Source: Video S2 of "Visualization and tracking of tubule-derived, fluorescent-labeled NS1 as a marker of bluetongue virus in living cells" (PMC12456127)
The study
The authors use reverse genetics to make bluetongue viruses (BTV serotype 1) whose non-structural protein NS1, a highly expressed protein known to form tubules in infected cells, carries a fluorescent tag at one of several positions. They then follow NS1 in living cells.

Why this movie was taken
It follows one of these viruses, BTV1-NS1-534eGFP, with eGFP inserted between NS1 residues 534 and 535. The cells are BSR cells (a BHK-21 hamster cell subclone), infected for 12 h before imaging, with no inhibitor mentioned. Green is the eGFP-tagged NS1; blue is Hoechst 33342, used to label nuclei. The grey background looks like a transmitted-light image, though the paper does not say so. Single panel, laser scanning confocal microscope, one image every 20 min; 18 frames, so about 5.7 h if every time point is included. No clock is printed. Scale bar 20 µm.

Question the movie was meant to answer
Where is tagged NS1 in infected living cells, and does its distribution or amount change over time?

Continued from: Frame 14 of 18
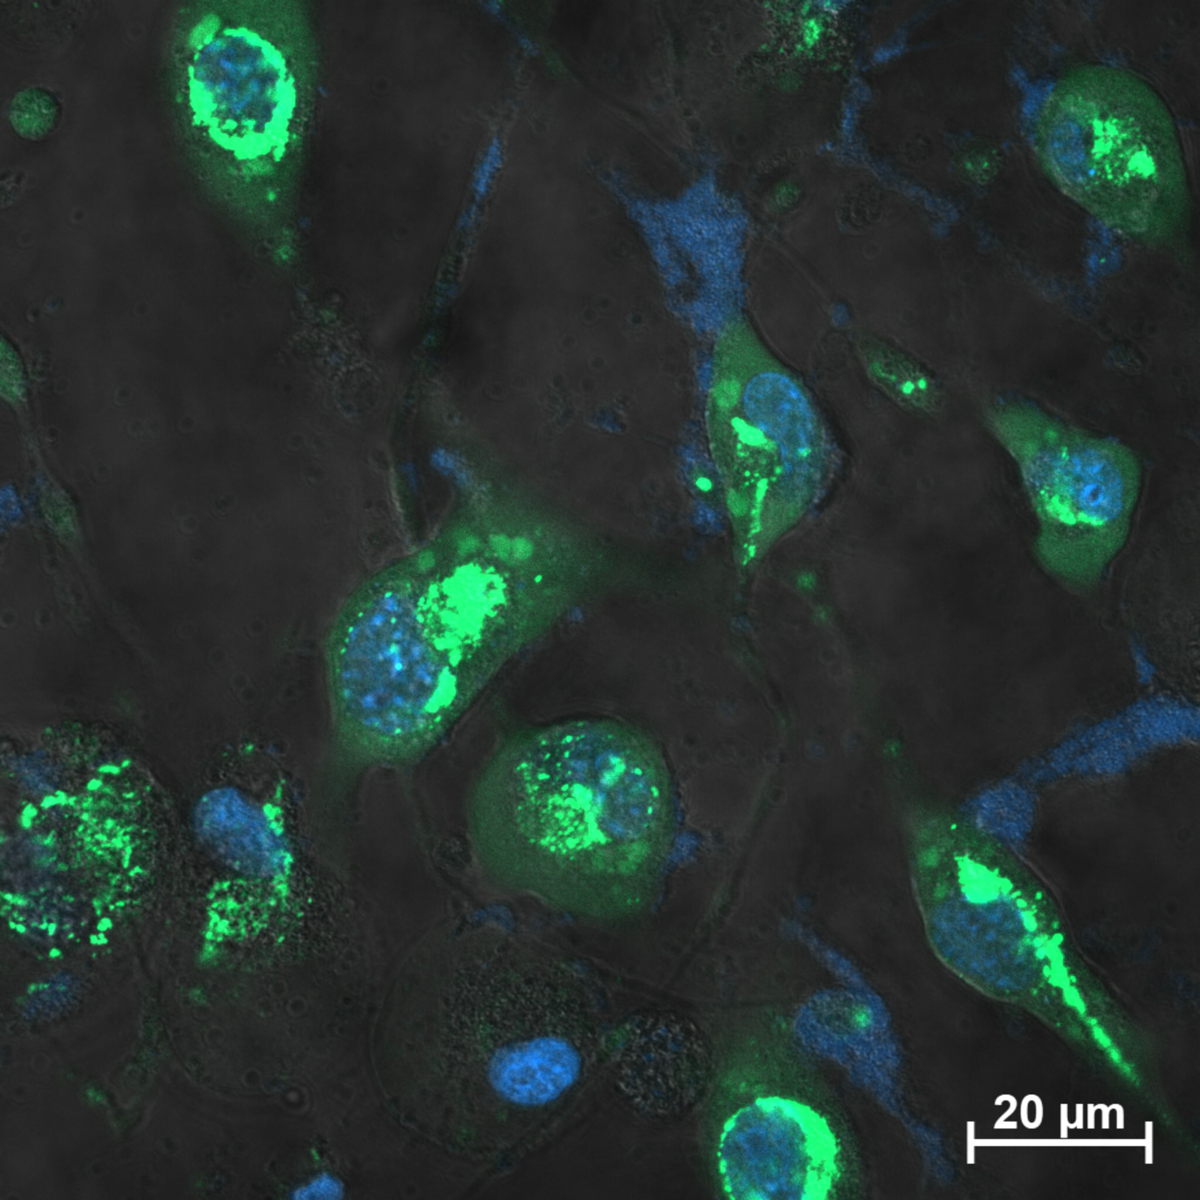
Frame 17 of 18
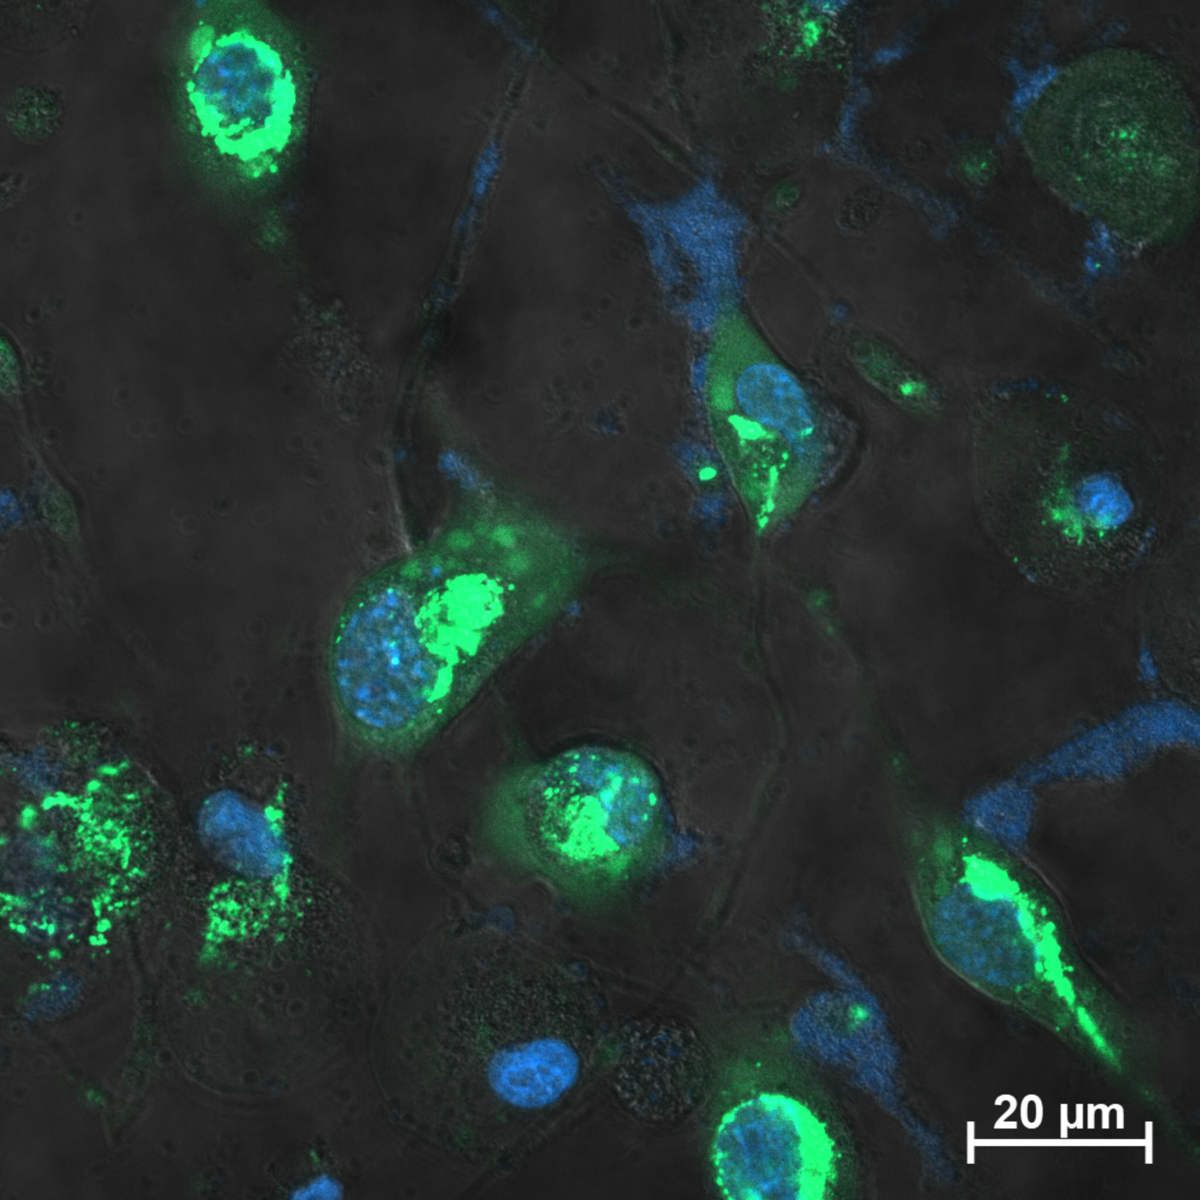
Lytic-type death resumes, and the small angular cell near the right margin repeats the sequence seen earlier. Within 20 min its body swells into a pale, rounded outline, about 60% larger in area, and its diffuse NS1 falls by about three-quarters, while clusters remain beside the nucleus. Membrane rupture probably released the soluble protein and left assembled NS1 behind. Its nucleus is still about 10 µm long with internal texture at that point; over the following 20 min it shrinks to about 7 µm and becomes smoother as the last haze goes, so chromatin condensation follows the leak here.

The cell at the upper right corner keeps its haze for 40 min, then abruptly becomes larger, round and granular. Its haze falls by about half, its clusters almost vanish and its nucleus disappears from view, so swelling out of the focal plane probably adds to dilution or leakage of NS1.

The round cell contracts by nearly a fifth in area and its NS1 looks denser again. Cell shape, orientation and focus could explain this without reassembly. The dense NS1 in the ring-bearing cells persists, and the spindle cell's deposits now form one continuous band along the nucleus.

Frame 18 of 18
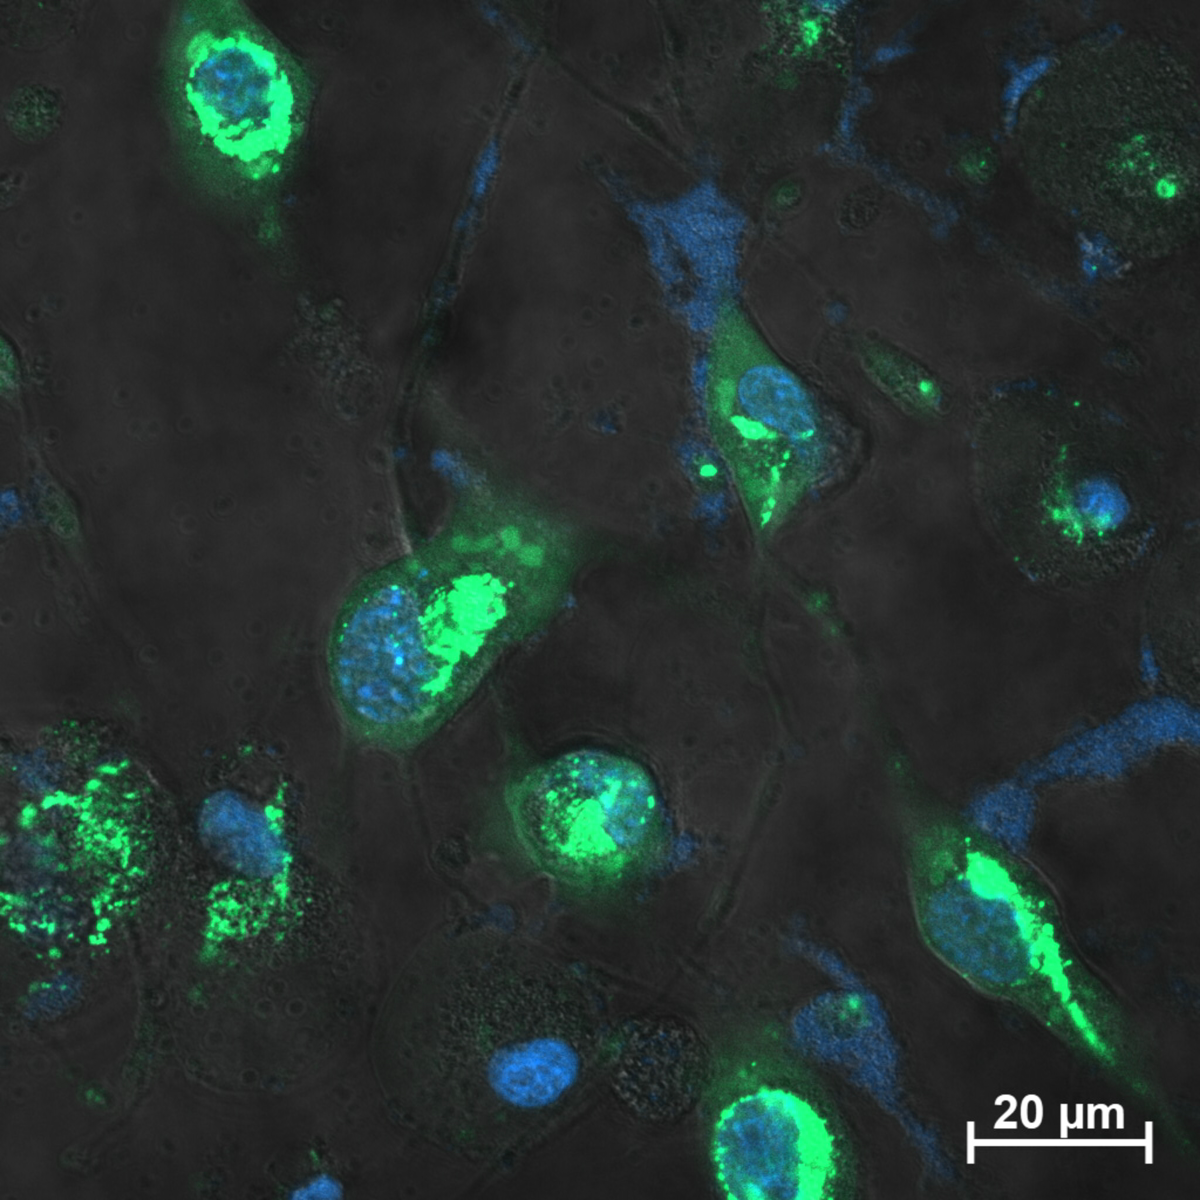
The swollen cell at the upper right corner completes its collapse in two steps. It had already ballooned 20 min ago, when it still held about half of its NS1 haze. Now that haze is nearly gone and the cytoplasm is coarsely granular, while some NS1 clusters remain. Swelling therefore came before the final loss, as expected if water influx strains the membrane before it fails; dilution, defocus and early leakage could all have contributed to the first drop. A bright, ring-like NS1 body about 2 µm across now stands out inside. A compact NS1 deposit lay in the same part of the cell before it ballooned, so this is probably that deposit returning to focus rather than new assembly in a leaking cell.

In the large central cell, the smooth round bodies regroup within 20 min while the dense perinuclear mass stays put, supporting mobile condensates distinct from fixed assemblies. The round cell draws in further but keeps its haze, as do the other survivors. Across the movie, NS1 remains mainly cytoplasmic, with one clear case of nuclear haze, and part of the clustered pool outlasts the soluble pool at cell death.

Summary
In other work, bluetongue virus cores make transcripts in the cytoplasm, host ribosomes translate them, and NS1 assembles into tubules. In this movie (about 12 to 17.7 h after infection), tagged NS1 forms a diffuse, probably soluble pool and bright clusters that are probably assembled or aggregated protein. Most surviving cells gather scattered puncta into dense perinuclear masses, rings or streaks, especially over the first 100 min, while retracting their edges. Continued assembly, merging, transport and contraction could all contribute. One round cell's mass looks looser by 4 h 20 min and later tighter, but clusters in a dead cell fluctuate similarly, so focus may explain much of this.

Six cells collapse at different times: the first by 40 min, two more by 2 h 40 min, one at about 3 h 20 min, and two in the final 80 min. They turn granular and lose their haze, often while swelling or blebbing, but keep part of their clusters if they had them. This suggests membrane rupture. Several nuclei then shrink or condense.

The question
The movie answers the question partly. Location is clear: tagged NS1 is mainly cytoplasmic, as a haze plus clusters beside or around the nucleus (frames 1, 6 and 18). In one cell the haze also fills the nucleus, sparing a nucleolus-like patch (frame 1), until the cell ruptures (frame 11). Puncta over nuclei cannot be placed inside them. Distribution clearly changes: clusters compact in many survivors (frames 1, 6, 11 and 14), and dying cells lose haze but keep some clusters (frames 6, 11 and 18).

Amount is unresolved. Haze clearly falls in dying cells. In the survivors that stay in view, haze becomes about 15–40% brighter while its area shrinks by roughly 40–60%, so contraction alone could concentrate it. Bright cluster area rises in several, mostly in the first two hours, but synthesis cannot be separated from crowding, focus or rounding, and the brightest areas are saturated. The movie cannot show whether clusters are tubules, nor how the tag affects NS1.

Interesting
1. Cluster load does not obviously predict death. The most packed cell and the cell with mostly diffuse NS1 both collapse early, while cells with heavy NS1 rings survive. Clusters may not be the direct cause of death. Confidence is low with so few cells, and light or Hoechst toxicity could contribute, although many unlabelled cells survive imaging in the study's 156eGFP movie. Track many cells alongside mock-infected, imaged controls and relate NS1 load to survival.

2. Smooth, round NS1 bodies enlarge, multiply, fade and regroup, while nearby masses stay put. They could be NS1 condensates or NS2-containing inclusion bodies, which are liquid-like in other work [PMC9638936]. Confidence is high that they differ from clusters in appearance and moderate that they are mobile; their identity is open. Co-label NS2 and viral RNA, image faster in several planes, and compare NS1 recovery after photobleaching.

3. Soluble NS1 seems to escape before the nucleus condenses, clearest in the cell near the right margin, and swelling comes before the final loss in two cells. This suggests lytic death, with moderate confidence. Add a membrane-impermeant dye and a caspase reporter, then test inhibitors of pyroptosis, necroptosis and apoptosis.

4. Diffuse NS1 is nearly as strong in one nucleus as in its cytoplasm, but almost absent from another. Entry of NS1, an eGFP-bearing fragment or a failing nuclear envelope could explain it. Confidence is high that it is nuclear and low about the cause. Stain NS1 and eGFP together, and blot for cleavage.

